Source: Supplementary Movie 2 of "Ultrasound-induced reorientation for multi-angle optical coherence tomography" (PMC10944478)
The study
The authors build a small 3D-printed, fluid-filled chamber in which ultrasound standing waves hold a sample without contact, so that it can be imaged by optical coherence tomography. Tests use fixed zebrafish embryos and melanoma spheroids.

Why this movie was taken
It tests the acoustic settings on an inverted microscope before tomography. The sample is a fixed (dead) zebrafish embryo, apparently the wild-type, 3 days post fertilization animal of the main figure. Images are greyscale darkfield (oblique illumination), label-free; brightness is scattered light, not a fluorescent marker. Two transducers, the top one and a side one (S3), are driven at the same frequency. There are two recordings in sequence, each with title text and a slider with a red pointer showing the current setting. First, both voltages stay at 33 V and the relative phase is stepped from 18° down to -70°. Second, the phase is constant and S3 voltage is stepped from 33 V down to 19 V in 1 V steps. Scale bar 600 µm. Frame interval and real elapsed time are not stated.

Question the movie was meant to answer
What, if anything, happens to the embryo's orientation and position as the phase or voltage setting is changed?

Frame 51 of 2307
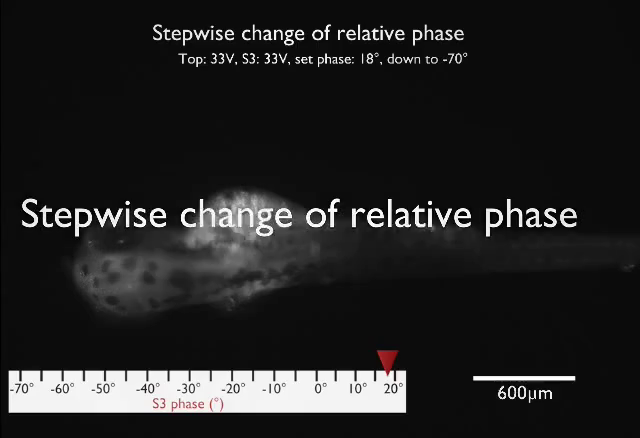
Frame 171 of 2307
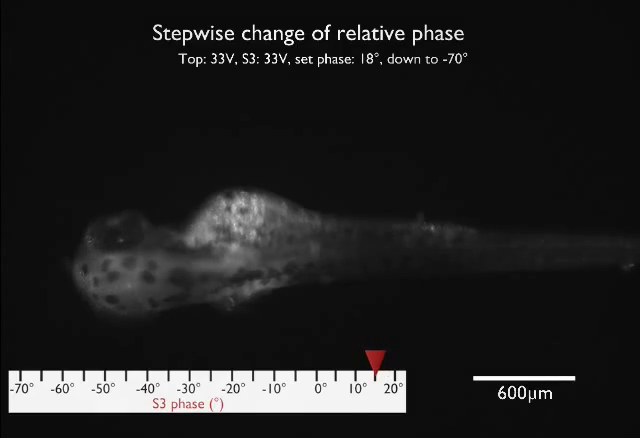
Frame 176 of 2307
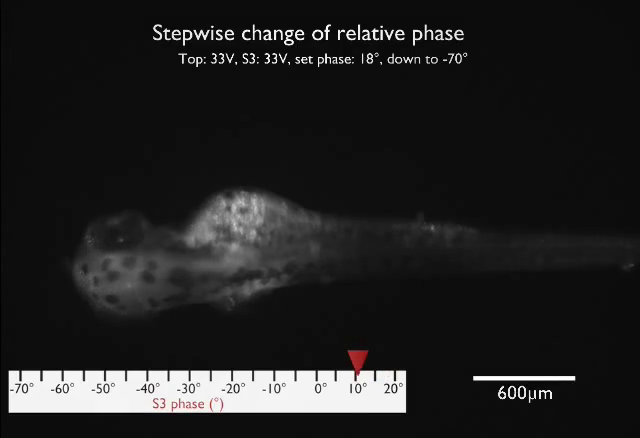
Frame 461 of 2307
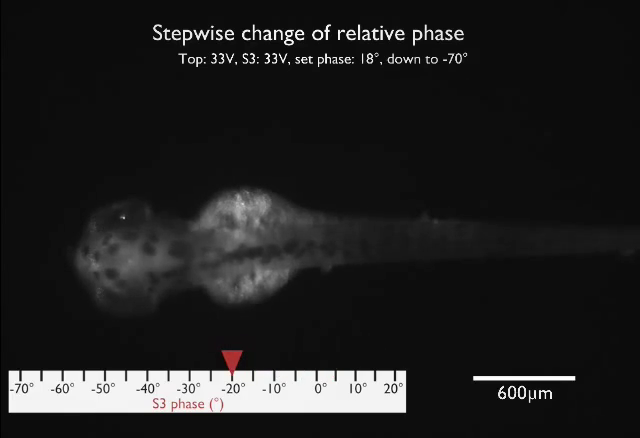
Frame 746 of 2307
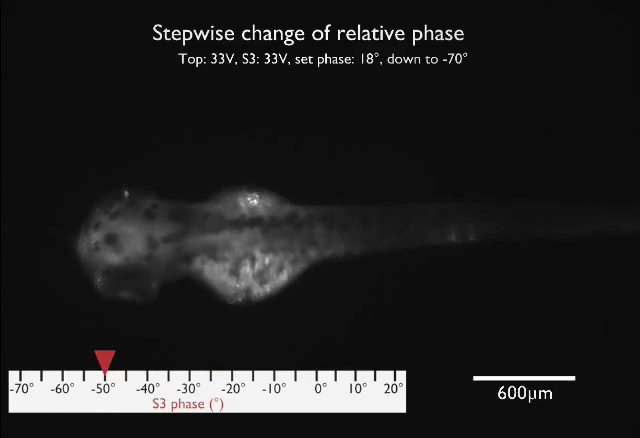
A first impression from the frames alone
One simple two-field rule may explain both sweeps, including why lowering S3 continues the roll instead of reversing it. Seen: roll is weak near 18°, steepest near the back-on pose at about -20° to -25°, and absent after -60°. It then restarts in the same direction when S3 voltage falls at -70°. Established: two coherent crossed standing waves add an interference term set by both amplitudes and by phase. In the simplest picture the trap axis then follows tan(2θ) proportional to 2AB cos(effective phase)/(A²-B²), with A the top and B the S3 amplitude. Inference: near-equal fields give a steep turn at effective quadrature with a plateau on each side, as seen. In this picture, lowering S3 continues the roll only if S3 was effectively the stronger field at equal 33 V. Had the top field been stronger, the same step should have rolled the embryo back. The movie may therefore reveal hidden field calibration: quadrature near a set phase of -20° to -25°, and S3 slightly dominant at 33 V/33 V. The notes describe the plateau and the restart but do not link them.

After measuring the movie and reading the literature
Two sound beams roll embryo; simple rule strains
In the one embryo filmed, model fits favour the side sound beam acting as the stronger one at equal voltage, but the simplest two-beam formula usually predicts too little roll when that beam is turned down.

What could not be tested comes first. No S3 field measurement turned up in the supplements read, S3 was not lowered at +18 deg, and there is one embryo in one movie. The mechanism is therefore inferred, not seen.

A fixed zebrafish embryo hangs between a vertical sound wave (top transducer) and a horizontal one (S3). The first reader proposed that one formula for crossed waves explains both sweeps and that S3 is secretly slightly stronger.

The observation holds. I read each setting from the slider, tracked surface features and fitted a rigid roll. Roll is slow near 18 deg, fastest between -20 and -25, and flat from -60 to -70. Lowering S3 then turns the embryo further the same way in 14 of 14 steps. Three of three track sets agree on this pattern. They disagree on total angle (63, 33 and 59 deg; the authors say about 90), although the method recovers known roll in synthetic tracks. I therefore repeated the tests at more than one scale.

The direction argument survives for this recording. The phase sweep passes through the back-on pose, and lowering S3 carries the embryo toward the one-eye pose of a dominant top wave. Models with S3 stronger beat models with S3 weaker in 15 of 15 matched fits. These replace an earlier, faulty version.

The plain formula mostly fails. It under-predicts the voltage-driven roll by 32-47% in 5 of 6 fits. In the sixth, the trunk at its own small scale, it fits well, so it is not excluded. One added term brings the error to about 1-3 deg: weaker interference, gravity on the yolk (which is uppermost, since the camera looks from below), or a spinning torque. These cannot be separated.

The hidden calibration is therefore loose. The S3/top ratio runs from 1.2 to 3.2, so 'slightly' is unproven. Quadrature runs from -15 to -42 deg. The predicted slower settling near quadrature was not seen. In the spheroid movie, cutting S3 by 3 V restores spinning, as expected if S3 was too strong, but spinning occurs near -80 and 100 deg.

The paper already tells the qualitative story: plateau, return at lower phase, hand-over to the top wave, and gravity. In the passages and figures opened, including Supplementary Figs. 2-5, I found no roll plot, formula or S3-versus-top comparison. The nearest opened work is the source itself, then the crossed-wave study PMC8291453. Schwarz 2015 and Lamprecht 2015 were not opened and may contain the rule. This is a modest calibration note on known physics.

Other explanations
(1) Plain rule alone. For: right direction and sigmoid; fits 1 of 6 cases (trunk at its own scale). Against: 5 of 6 under-predict voltage roll by 32-47%. 15%.
(2) Top stronger at 33/33 (r<1). For: gravity brings head rms down to 6.9-9.9. Against: loses 15 of 15 matched comparisons; predicts passage through the one-eye pose. 8%; it survives if the acoustic minor axis is not left-right or if fields changed between recordings.
(3) Gravity on the heavy yolk. For: view is from below, so back-on is yolk-up, an unstable balance that would steepen the turn; the paper stresses gravity; rms 2.1-2.6 at 3 of 3 head scales. Against: not separable from 4 or 5. 45% as a material contributor.
(4) Spinning torque, largest at quadrature. For: lowest or near-lowest head rms, 2.0-2.1 at 3 of 3 scales; spheroid spins in Movie 3. Against: authors say restoring torque always exceeded it in embryos, which bounds but does not remove it. It moves quadrature to -41/-42. 35%.
(5) Interference weaker than ideal, e.g. imperfect overlap or pressure-type forces. For: rms 1.2-2.6. Against: an added free parameter with no independent measure. 40%.
(6) Resonance or electrical change with setting or between recordings. For: 9 px shift at the join. Against: same pose at the join. 20%.
(7) Tracking or display artefact for the basic pattern. Against: 3 of 3 track sets agree. Under 2%; the absolute scale remains suspect.
Percentages for 3-6 can overlap.

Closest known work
Nearest opened: PMC10944478, the source (passages and supplements). Same movie and qualitative mechanism. Left as new: measured roll curves, the joint-fit test of one rule, and the inference that S3 is effectively stronger.
PMC8291453 (passages read): two perpendicular waves give linear local velocity at 0/180 deg and circular at 90 deg, with spin torque quadratic in drive. Same two-field basis; measures spin torque in air, not a stable roll angle.
PMC12092699 (passages read): computed rotation of a non-spherical object in a phased-array trap; different device, no two-field calibration.
PMC7892888 (search result only): zebrafish larvae rotated by vortex streaming; different mechanism.
Schwarz et al. 2015 and Lamprecht et al. 2015 (not opened; no PMC id found; known only as cited in the source supplement): fibre rotation by phase modulation, and phase-dependent viscous torque. They did not appear in my searches, so Schwarz may already contain the angle rule.

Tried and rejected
Earlier r<1 fits were flawed: the roll axis repeats every 180 deg and the curve was not unwrapped. Redone; r<1 still loses, by a smaller margin.
The earlier statement that quadrature is about -22 +/- 4 is withdrawn: spinning-torque fits give -41 to -42, and trunk fits -15 to -29.
The earlier statement that the plain rule fails everywhere is narrowed: it fits the trunk at its own scale.
The gravity fit that did not converge at the x1.3 scale now converges at all three.
Some r<1 fits sit at the edge of the allowed phase range (-75), so their rms may be slightly overstated.
Pinning total roll in the fit dumped the excess into the first or last frame; not used.
Settling near quadrature: 24 movie frames to 37% at -20 and -25, against 20-28 at nearly every other phase step. The predicted slowing is not seen, but real time is unstated, so the result is weak evidence against.
Movie 3 phase offset does not match this movie.
A check gave no output and a check stopped part-way; redone in checks.

